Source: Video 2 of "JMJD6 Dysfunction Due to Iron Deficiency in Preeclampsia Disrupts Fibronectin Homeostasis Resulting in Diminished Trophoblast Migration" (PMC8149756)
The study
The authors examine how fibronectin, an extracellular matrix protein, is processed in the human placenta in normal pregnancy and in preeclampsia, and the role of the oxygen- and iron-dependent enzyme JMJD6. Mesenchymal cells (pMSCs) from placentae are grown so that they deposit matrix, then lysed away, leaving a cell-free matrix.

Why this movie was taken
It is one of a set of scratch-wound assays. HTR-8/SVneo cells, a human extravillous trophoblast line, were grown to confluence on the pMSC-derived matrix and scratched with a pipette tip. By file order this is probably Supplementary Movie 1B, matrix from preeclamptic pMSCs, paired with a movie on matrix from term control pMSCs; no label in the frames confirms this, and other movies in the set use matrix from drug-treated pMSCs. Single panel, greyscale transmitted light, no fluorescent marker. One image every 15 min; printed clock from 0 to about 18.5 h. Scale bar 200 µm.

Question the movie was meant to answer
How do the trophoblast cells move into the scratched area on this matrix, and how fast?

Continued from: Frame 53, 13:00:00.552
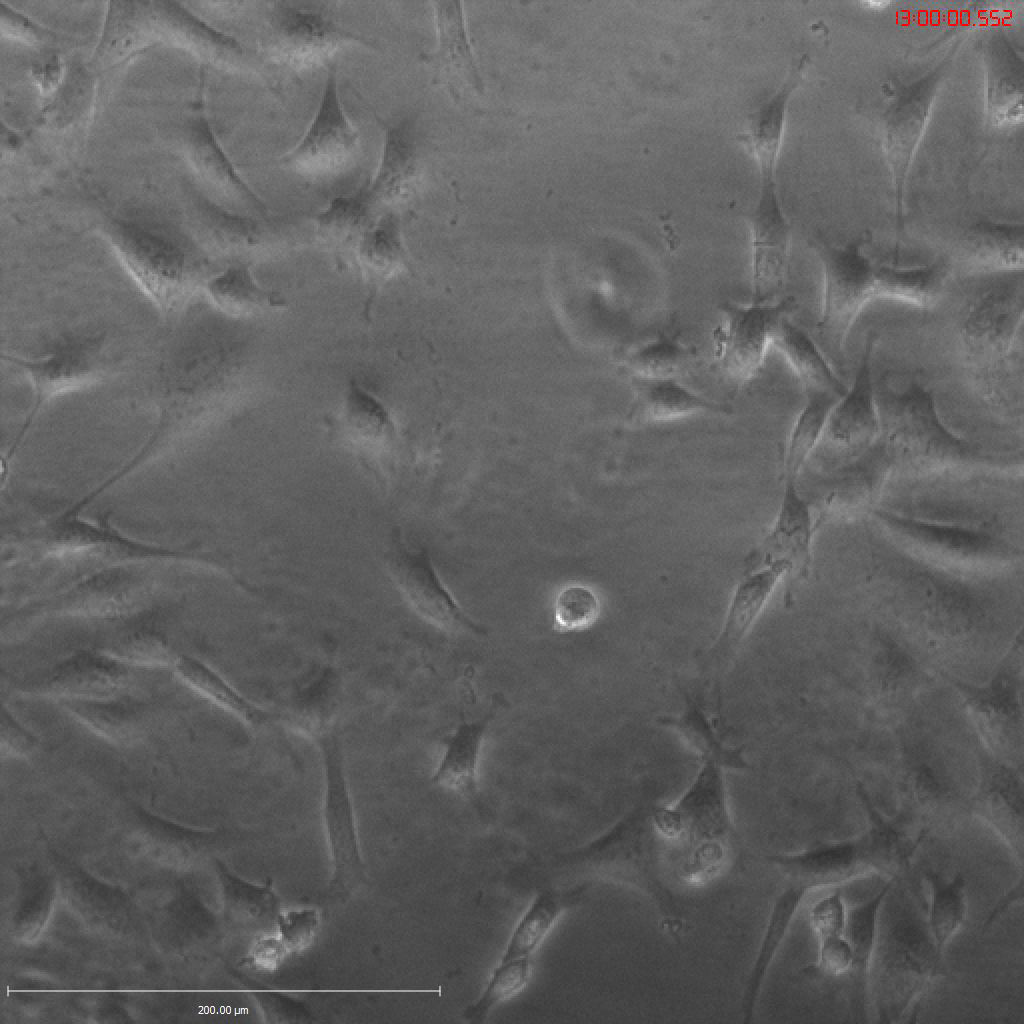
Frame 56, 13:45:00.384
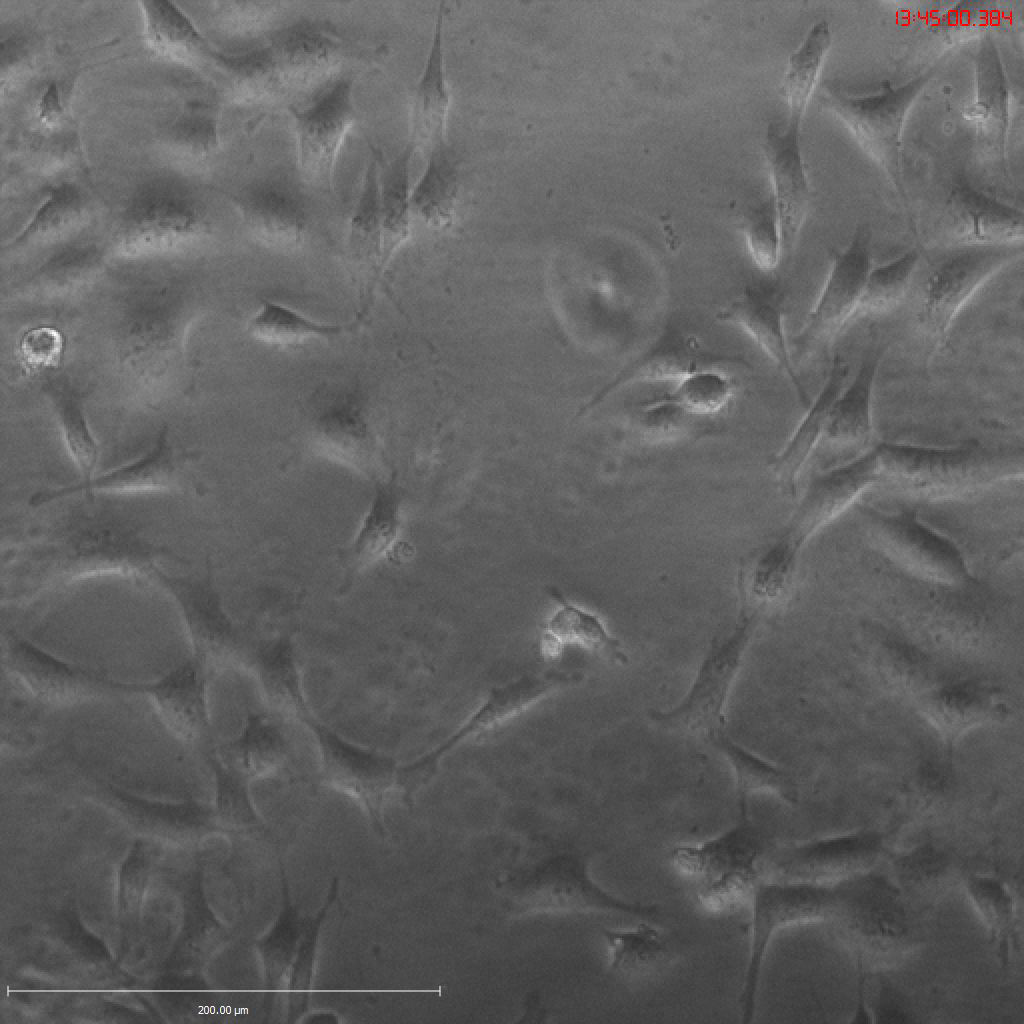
The former leading trophoblast was delayed in mitosis rather than failing to adhere: still spherical at 13:15, it forms two touching daughters by 13:30. By 13:45 both are beginning to spread, each with a short process, while the bright round body that the mother cell carried remains attached, so division places two new cells directly inside the gap. A follower stretches toward them into a spindle about 80-90 µm long, its rear still touching a concave-edged chain from its margin, probably through protrusion against shared tension. Opposite, a cell slides roughly 30 µm, mostly along the gap, and the closest distance between fronts falls to about 30 µm.

Higher up, the slower margin's finger revives: a cell crosses to its tip and rounds, perhaps for mitosis, while a thin process extends inward. The gain is uneven, since the spindle that had slid forward on the faster margin retreats about 25 µm toward a neighbour.

Behind that margin, a granular sphere travels some 40 µm beside a spread cell without dividing. Transport of a poorly attached cell is likelier than active migration.

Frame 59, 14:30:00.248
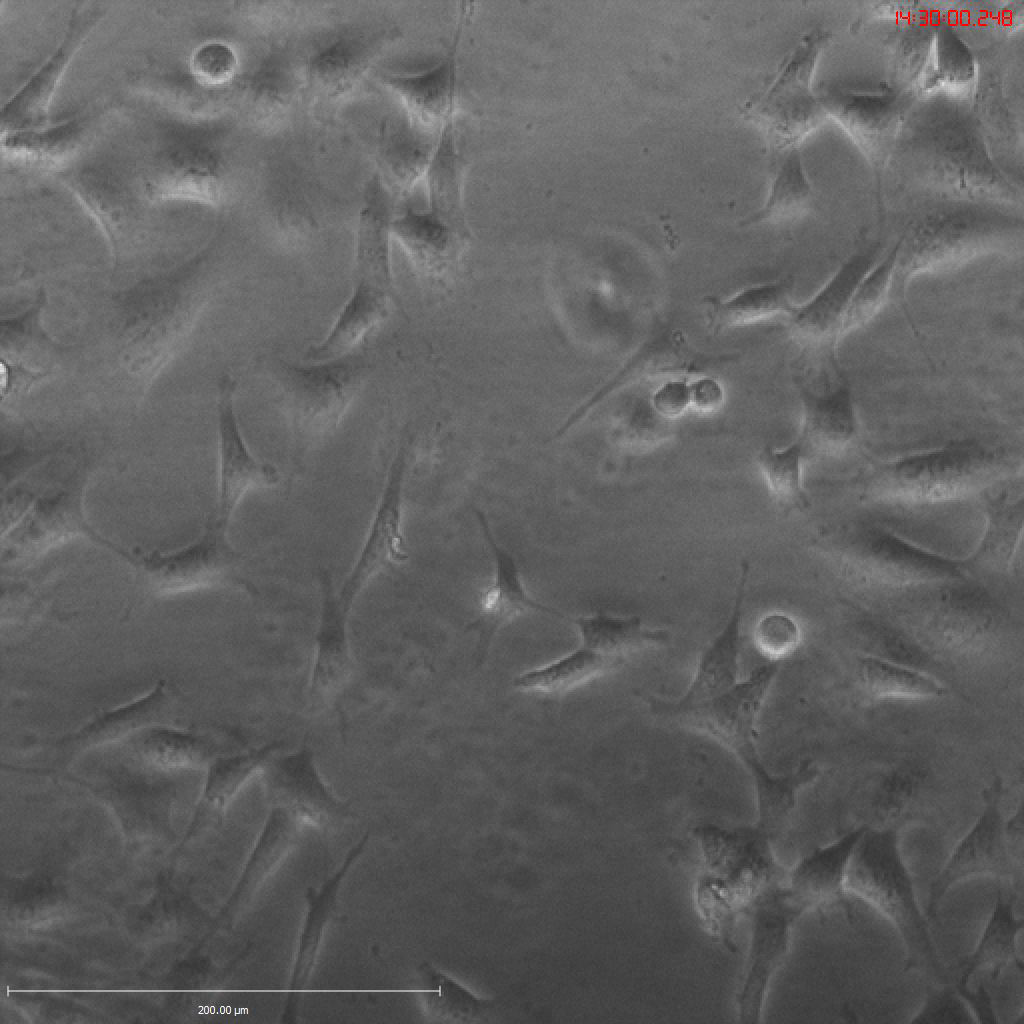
The trophoblast daughters born inside the gap are now migrating in different directions. By 14:30 one has turned about 40 µm back toward its own margin, carrying the bright round body. The other apparently joins the follower, which loses its chain by 14:15. The follower's rear then retracts some 70 µm as its body advances about 30 µm, probably as adhesion release lets contractility pull it forward. The chain member it left falls back, supporting shared tension. This pair now reaches as far across as the opposite front's foremost process, but they remain roughly 25-30 µm apart without visible contact.

Opposite, the rounded finger-tip cell becomes two touching daughters by 14:30, confirming mitosis, while the thin process beside them lengthens by about 15 µm. A lower cell rounds by 14:15 and stays single, probably entering mitosis. Farther down, a cell leaves the opposite front and moves about 40 µm into the gap within 15 min, then turns along it, covering some 90 µm in all; speed is therefore available on this matrix, but direction is poorly held.

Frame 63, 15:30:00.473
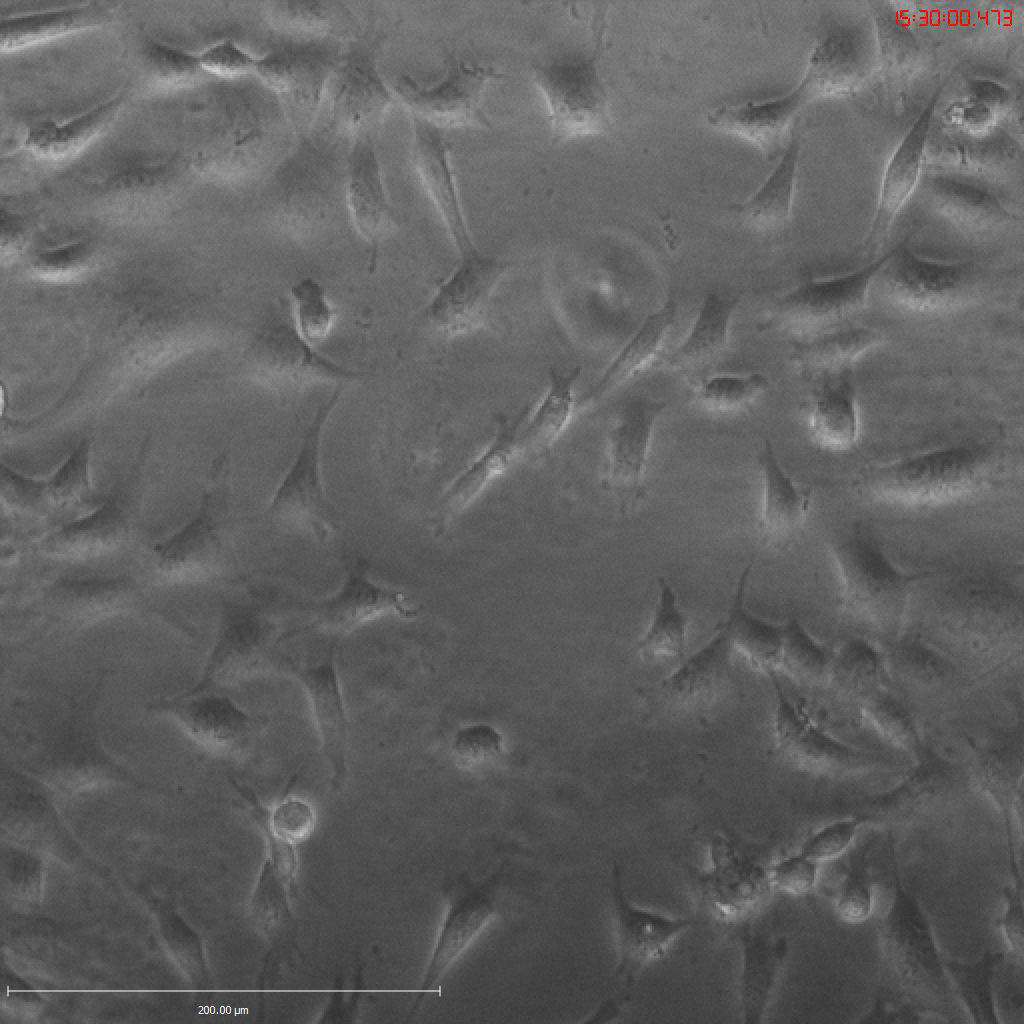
Trophoblasts from the two margins now meet inside the gap, but as individuals. The pair in mid-gap splits. One member reaches the opposite spindle by 15:00, trailing a thin strand to its partner, and the strand is gone by 15:15. The crosser stays beside its new neighbour, while its partner falls back some 50 µm and compacts, probably because traction released on one side lets each cell repolarise alone.

The daughter carrying the bright piece travels about 50 µm, mostly along the gap, compacting on the way. By 15:30 it appears aligned end to end with cells of the opposite finger, whose new daughters have re-spread. Neither meeting links back to the first margin, so the gap is not continuously bridged. Higher on that margin, a cell moves inward by roughly 45 µm after 14:45.

Opposite, the lower sphere divides by 14:45, confirming mitosis, and its daughters spread by 15:15-15:30. Another sphere below becomes a pair by 15:15. A newly rounded cell on the first margin is probably entering mitosis.

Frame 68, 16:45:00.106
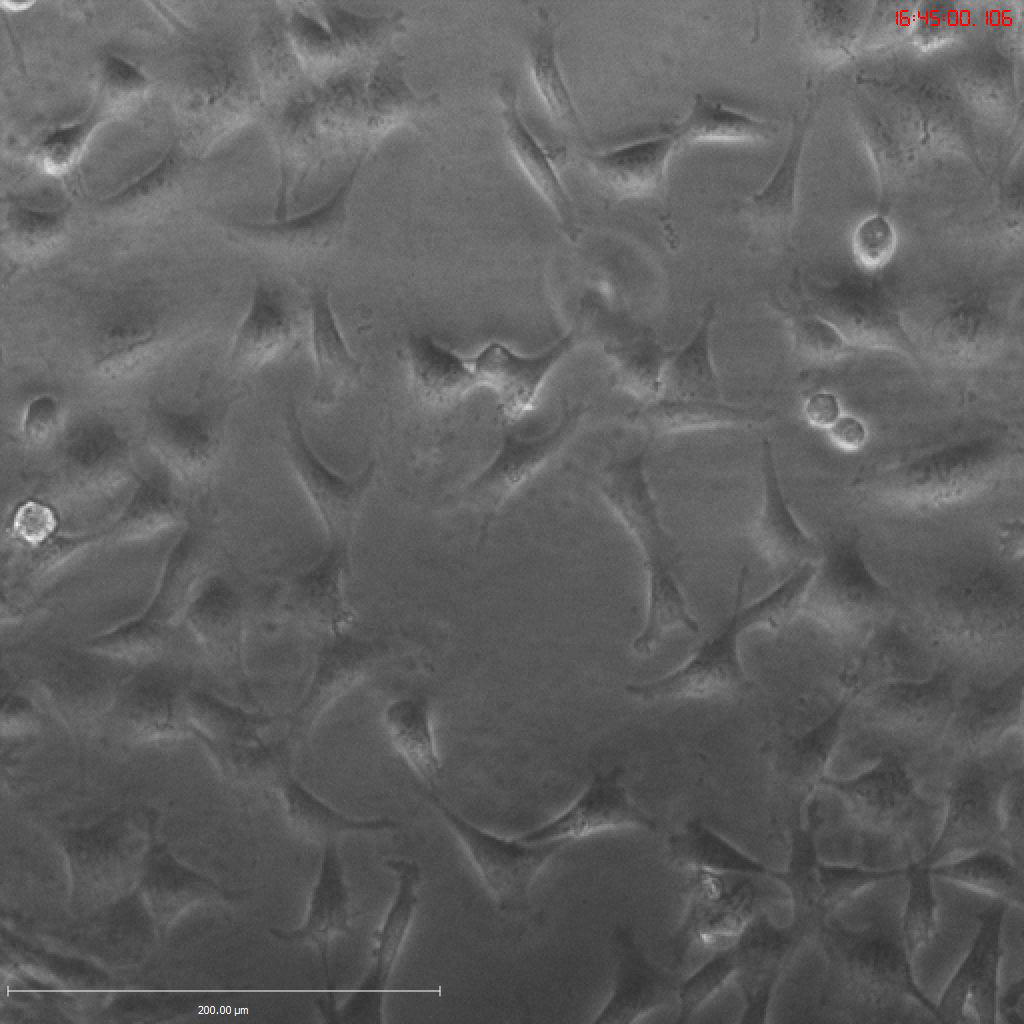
The trophoblasts now join into chains that almost span the gap, so closure proceeds by contact between individuals rather than by a sheet. The crosser's compact former partner re-spreads by 16:00 without dividing and meets a cell migrating up the gap. That cell has already sent a thin process to another by 15:45; the contact is lost at 16:15 and remade by 16:30. The other cell comes from the opposite front and has itself moved about 55 µm since 15:30, up the gap and away from its own margin. Their concave outlines at 16:45 suggest actomyosin tension shared through these contacts. Higher up, a spindle from the faster margin moves inward and, by 16:45, joins the cluster reaching the opposite side. Small breaks remain behind both chains, and between them about 140 µm is still open, because cells gather around existing contacts.

The sphere on the faster margin divides by 15:45, confirming mitosis, and its daughters flatten by 16:15. Opposite, a cell rounded by 15:45 becomes two daughters at 16:30, still spherical at 16:45. A nearby spindle draws in to a sphere on a thin retraction strand, probably entering mitosis, so division still interrupts migration.

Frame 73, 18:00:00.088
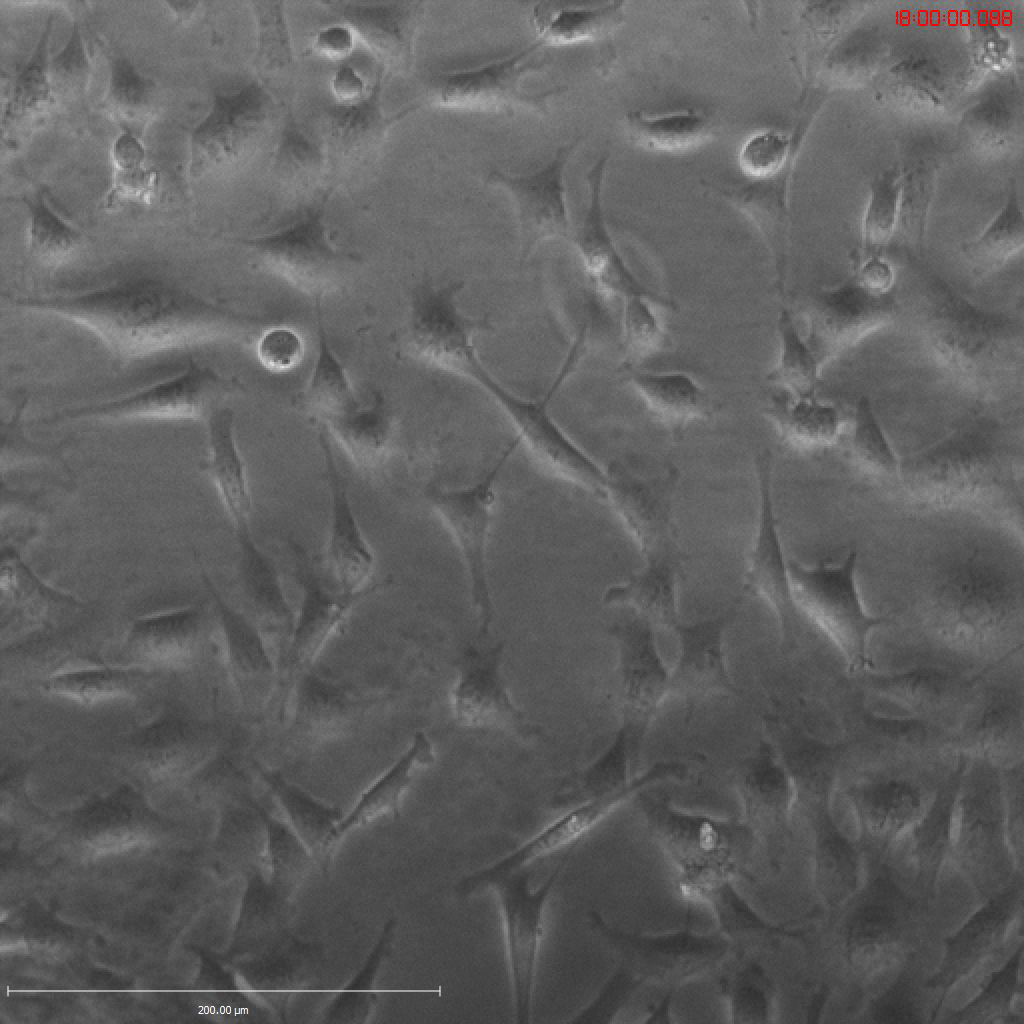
The trophoblasts turn the upper bridge into a branched chain but give up the lower one, so contact across the gap is easily reversed. In mid-gap, three thin processes meet at one tapered cell by 17:30. By 18:00 one has become a strand of about 45 µm to a smaller cell, which is itself drawn out. The chain now extends along the gap, joining cells at the opposite front, probably under shared actomyosin tension. A narrow break still separates it from the faster margin. Lower down, two chain partners become parallel spindles by 17:15 and leave that margin behind, reopening roughly 50 µm. Between the chains, a cell leaves the faster margin and moves about 40 µm inward.

Opposite, the cell on the retraction strand divides by 17:45, confirming mitosis; one daughter is elongated by 18:00, the other still round. The earlier pair has flattened. Another sphere behind the faster margin divides by 18:00, while cells on both sides round anew, probably for mitosis.

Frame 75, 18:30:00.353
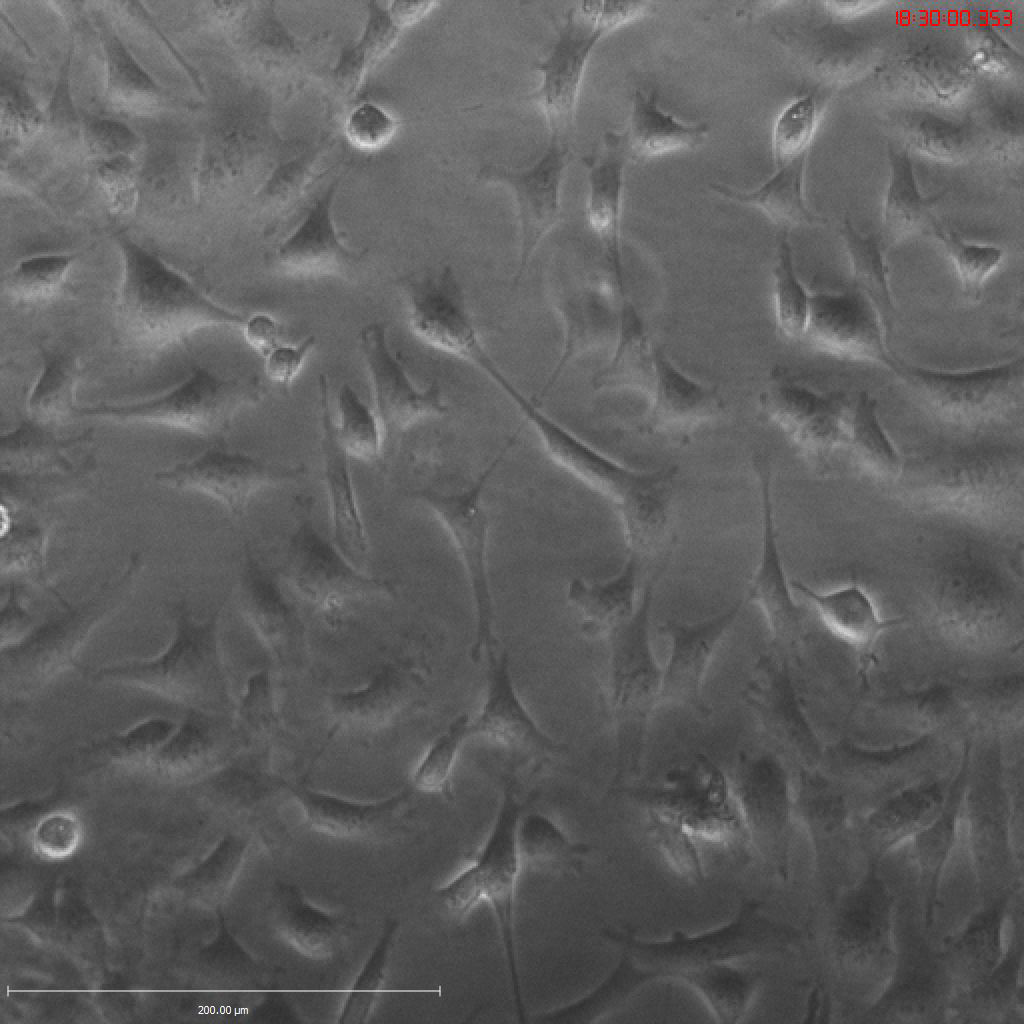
The trophoblasts end the recording as a network spanning much of the gap, not a sealed sheet, because contacts still form and fail within 15 min. High in the gap, a thin strand joins a compact cell on the faster margin to a spindle at 18:15. By 18:30 that cell is spherical, probably for mitosis, the strand has faded to a broken trace, and its partner has shifted about 20 µm away, supporting tension across the link. Lower down, a cell moves in about 30 µm and joins the mid-gap chain from the faster margin. The chain's thinnest strand is now so faint that continuity is uncertain. Below it, a long spindle withdraws its process from the opposite side.

The sphere on the faster margin divides by 18:15, and its daughters remain rounded. One sphere opposite becomes a single tapered cell, so mitosis is unsupported there.

Closure is therefore incomplete at 18.5 h despite fast individual movement and repeated division; poor persistence probably limits it. Attributing this to the matrix requires the paired control.

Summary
HTR-8/SVneo trophoblasts probably combine integrin grip, actin-driven protrusion and myosin contraction to enter the scratch on this matrix; none of these molecules is labelled here. At 0 h, ragged, loosely packed margins lay about 350 µm apart at their closest. By 2:30 single cells were entering, and by 5:15 the fronts were fingered. Cells repeatedly joined, stretched thin links and separated, so leaders changed and some gains were lost: one leader surged about 40 µm at 10:15-10:45, then collapsed by 11:30, reopening the closest distance from 60 to more than 110 µm.

Division ran throughout. Cells rounded, formed two daughters, usually within an hour, and re-spread at different rates; the former leader divided inside the gap at 13:30. Cells crossing from one margin met the other by 15:00. Chains almost spanned the gap at 16:45, but the lower one detached by 18:00. At 18:30 scattered cells and branched chains occupied much of the wound, leaving open spaces. Cells thus filled the wound by individual migration, shifting contacts and division, without a coherent sheet.

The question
The movie answers it partly. How the cells move is clear: they advance individually or in brief chains, with frequent turning, retreat and division. Speed is only estimated. The closest distance between fronts fell from about 350 µm at 0 h to 200 µm at 5:15, 140 µm at 7:15, 90 µm at 10:15 and 30 µm at 13:45, with the setback at 11:30. This averages about 23 µm/h for both fronts together, slowing from about 30 to 17 µm/h after 7:15. Single cells moved 30-40 µm within one 15-min interval (roughly 120-170 µm/h), far faster than the front. Leading cells define the closest distance, so it overstates closure of the whole front, which remains incomplete at 18:30.

In the companion movie (Video 1, probably the control matrix), the gap is similarly wide at the start, but both fronts advance more densely and leave a nearly continuous layer by 18:30. That fits slower closure here, and HTR-8/SVneo cells also migrated less on gels containing preeclamptic placental matrix in other work (PMC9045993). It is one unlabelled pair, however, and cell density at the margins matters: another movie in the set starts from confluent margins and is closed by 7:15. A matrix effect needs confirmed identity, matched density and replicates.

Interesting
1. Division repeatedly removes front cells from spreading migration, and sisters can re-spread at different times (07:30-07:45, 09:15-09:30). Proliferation may add cells while interrupting leadership. I am confident of the divisions, less of their net effect. Track a nuclear reporter with and without a cell-cycle block, on both matrices.

2. Cells often retreat or move apart when thin links fail or fade (11:45, 18:30). Shared tension may guide or restrain them. The sequence is clear, the force inferred; the leader's withdrawal at 9:15 shows that rear tension alone is insufficient. Cut links by laser with traction force microscopy, and test mild myosin inhibition.

3. A refractile body, probably debris or a dying cell, shifts beside neighbours and by 13:00 lies within a cell's outline. This could be engulfment by trophoblasts, but confidence is low because overlap looks the same. Use a death marker, a pH-sensitive engulfment dye and confocal sections.

